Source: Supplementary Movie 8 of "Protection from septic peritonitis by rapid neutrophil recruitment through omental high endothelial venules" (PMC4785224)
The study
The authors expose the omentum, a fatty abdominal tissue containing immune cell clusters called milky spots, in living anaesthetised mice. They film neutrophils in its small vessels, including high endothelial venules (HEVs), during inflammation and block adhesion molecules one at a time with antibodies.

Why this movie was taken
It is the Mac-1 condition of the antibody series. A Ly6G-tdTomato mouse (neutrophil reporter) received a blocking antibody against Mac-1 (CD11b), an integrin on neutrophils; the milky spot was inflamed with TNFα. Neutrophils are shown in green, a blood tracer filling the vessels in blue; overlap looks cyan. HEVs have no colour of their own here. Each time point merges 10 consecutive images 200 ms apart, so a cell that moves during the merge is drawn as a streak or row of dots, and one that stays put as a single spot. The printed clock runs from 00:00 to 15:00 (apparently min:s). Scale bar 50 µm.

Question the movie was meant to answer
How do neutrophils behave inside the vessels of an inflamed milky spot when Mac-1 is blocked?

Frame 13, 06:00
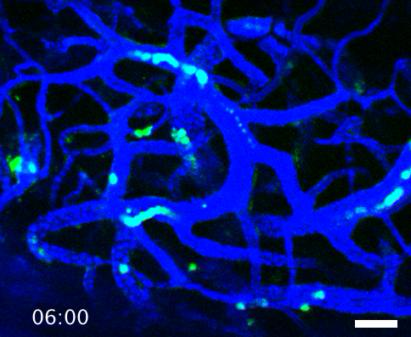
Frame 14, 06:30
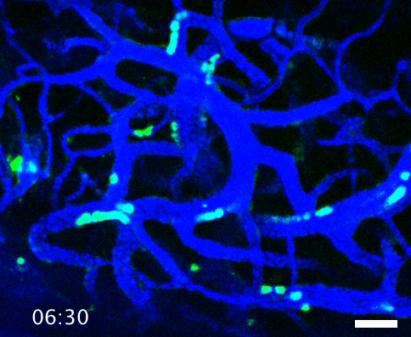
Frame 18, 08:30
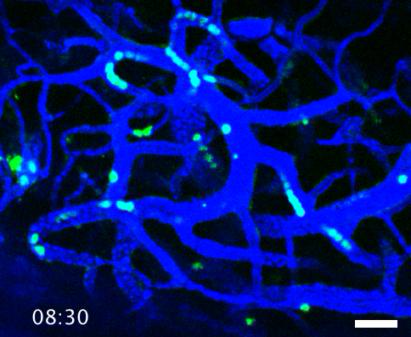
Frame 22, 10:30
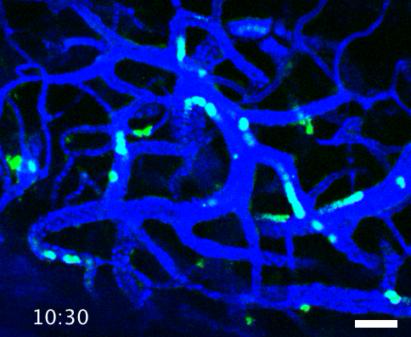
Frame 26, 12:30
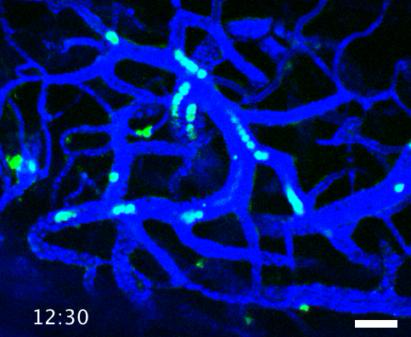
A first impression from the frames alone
A sub-cellular reporter particle appears to travel along the vessel like a cell, creep along the wall, lodge for about six minutes and then shift again. Seen: at 06:00 a line of tiny, evenly aligned reporter dots runs down the central trunk. Each is far smaller than the neutrophil spots nearby, and they lie roughly ten micrometres apart. At 07:00 small dots lie at the lower left wall of the same trunk. From 07:30 to 08:30 one tiny spot steps up the trunk by several micrometres per interval. It then stays almost fixed until 14:30 while whole cells stream past, and is several micrometres further up at 15:00. A second tiny spot sits at the lower trunk junction for most of the movie. Inference: the row at 06:00 looks like one small particle caught in successive images, so these would be free-moving neutrophil fragments or vesicles, not only marks left on a wall. The later steps are stop-and-go, as if adhesion bonds are released and re-formed. Known: rolling and crawling neutrophils can shed membrane tethers and fragments, and tagged particles can carry selectin ligands and integrins. The earlier summary noted the lodged spots but not the moving row or the stepwise travel. It is not proven that the 06:00 and 07:30 particles are the same.

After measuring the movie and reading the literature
Tiny neutrophil-coloured specks stick and sometimes hop
In an inflamed mouse omentum, a few specks much smaller than neutrophils but carrying the neutrophil colour sat on a vessel wall for minutes; one of three moved in steps, and one separate row of dots suggests a speck rolling at roughly cell speed, which fits already described neutrophil-derived vesicles.

Rolling neutrophils can shed pieces of themselves. The question was whether such pieces behave as adhesive objects in this Mac-1-blocked omentum. The decisive tests cannot be run: no unmerged images, nuclear or platelet marker, reporter-free mouse or unblocked control is available. Neutrophil origin and adhesion bonds are therefore inferred.

What is seen is small in number. One bright row of about seven tiny dots appears at 06:00, in 1 of 30 distinct frames. Its clean gaps are about 8 µm, others range from 5.4 to 14.3 µm. As one object imaged every 200 ms it would move at roughly 38 µm/s, within the broad range suggested by whole-cell streaks; the match is only approximate. The row is narrow: 9 of 10 samples are at or below 5.2 µm, against 0 of 68 amplitude-matched samples from 11 cell streaks. That disfavours a dim cell edge. It looks like wall-bound rolling rather than the free movement first proposed.

Three specks lodge in the trunk. One moves 4.3 and 8.9 µm after 07:30, stays within 1.5 µm per measured interval from 08:30 to 14:30, then lies 7.8 µm further at 15:00, all relative to a second lodged speck. The second shows no clear movement of its own for 15 minutes, and the third leaves after two. So stepping is seen in one of three. The stepping speck loses over half its signal, but its neighbour dims too, and its last brightness lies within the preceding spread. The 06:00 row is dimmer than the lodged specks and cannot be joined to this track.

In Movie 7, with E-selectin blocked instead, 16 in-vessel specks were followed; 5 had a step above 4 µm and 11 did not. Some steps may be linking swaps. Such specks are thus not peculiar to Mac-1 blockade. Movies 2 and 4 could not be judged.

Neutrophil-derived vesicles or fragments explain this best. Platelet-like bodies, debris or a dye clump remain possible because the tracer channel is near saturation. Flow direction is unknown.

The source paper counts only whole cells. Figure 2c, enlarged, has some small dots that its legend does not discuss; Figure 1, Supplementary Figs 1 and 3 and the supplementary text add nothing. The nearest known work already reports Ly6G-positive vesicles sticking to and rolling along inflamed vessels (PMC10897202); broken tethers and blood migrasomes are also described. What is left as new is the omental setting, the blocking conditions and one stepwise track. Mac-1-independent particle arrest is an untested possibility.

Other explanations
Cap or out-of-focus edge of whole neutrophils (about 12% for the row, about 5% for lodged specks). For: streaks fade along their length and the row uses the same lane; faint frame-15 dots can also measure narrow. Against: width at matched brightness and minutes of compact shape.
Platelet or other body carrying reporter, autofluorescent debris, or tracer clump (about 15%). For: platelet-sized, no marker, blue near saturation. Against: green is well above surround (155-214 vs 12-13 in clear frames); similar specks in Movie 7.
Different particles rather than one (about 35% for 07:00-15:00 as a whole, about 15% for 07:30-14:30, about 25% for the last hop). For: 30 s gaps and several specks. Against: steps along one wall; the 15:00 brightness (1,947) lies within the preceding spread (1,894-2,563).
The 06:00 row as several particles rather than one (about 25%). For: unequal gaps. Against: a single line, no similar bright row in other frames.
Drift, hot pixels, compression (<3%): the steps remain after local correction.

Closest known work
Nearest: PMC10897202 (opened, passages). In endotoxemic cremaster vessels numerous Ly6G+ neutrophil vesicles (3 µm or less) adhered or slowly moved along the wall ('EV rolling'). Same: neutrophil-marked specks sticking and rolling in inflamed vessels. Differs: antibody label, LPS 8-12 h, cremaster. Left as new: the place (omental milky spot), the Mac-1 and E-selectin block conditions, and one stepwise track.
PMC8230032 (opened): tethers of rolling neutrophils break into elongated structures that round up over about 4 h (citing Marki 2021, not opened). Possible source; different shape and timing.
PMC11251984 (opened): neutrophil migrasomes of about 1 µm in blood carry Mac-1, L-selectin and PSGL-1 and increase with LPS or E. coli; shown in liver and at injury sites.
PMC7806483 (search abstract only): neutrophil-derived trails and microvesicles.
PMC4928115 (search abstract only): tethers and slings in rolling mouse neutrophils.

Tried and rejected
Drift as cause of the steps: rejected with the second lodged speck as reference. Cell edge for the row: disfavoured by matched-amplitude widths, 0 of 68 cell samples against 9 of 10 row samples at or below 5.2 µm. Exact speed match to cells: not established, because streak peaks overlap or saturate and spacing is noisy. Brightness as identity proof: both lodged specks dim over time, so it neither proves nor refutes the last hop. Blue channel as a test for dye clumps: uninformative, near saturation. Flow direction: not determinable from the merges. First Movie 7 tracker often lost its target; drift-corrected linking replaced it. Shedding in Movie 7 frames 3-10: not established.

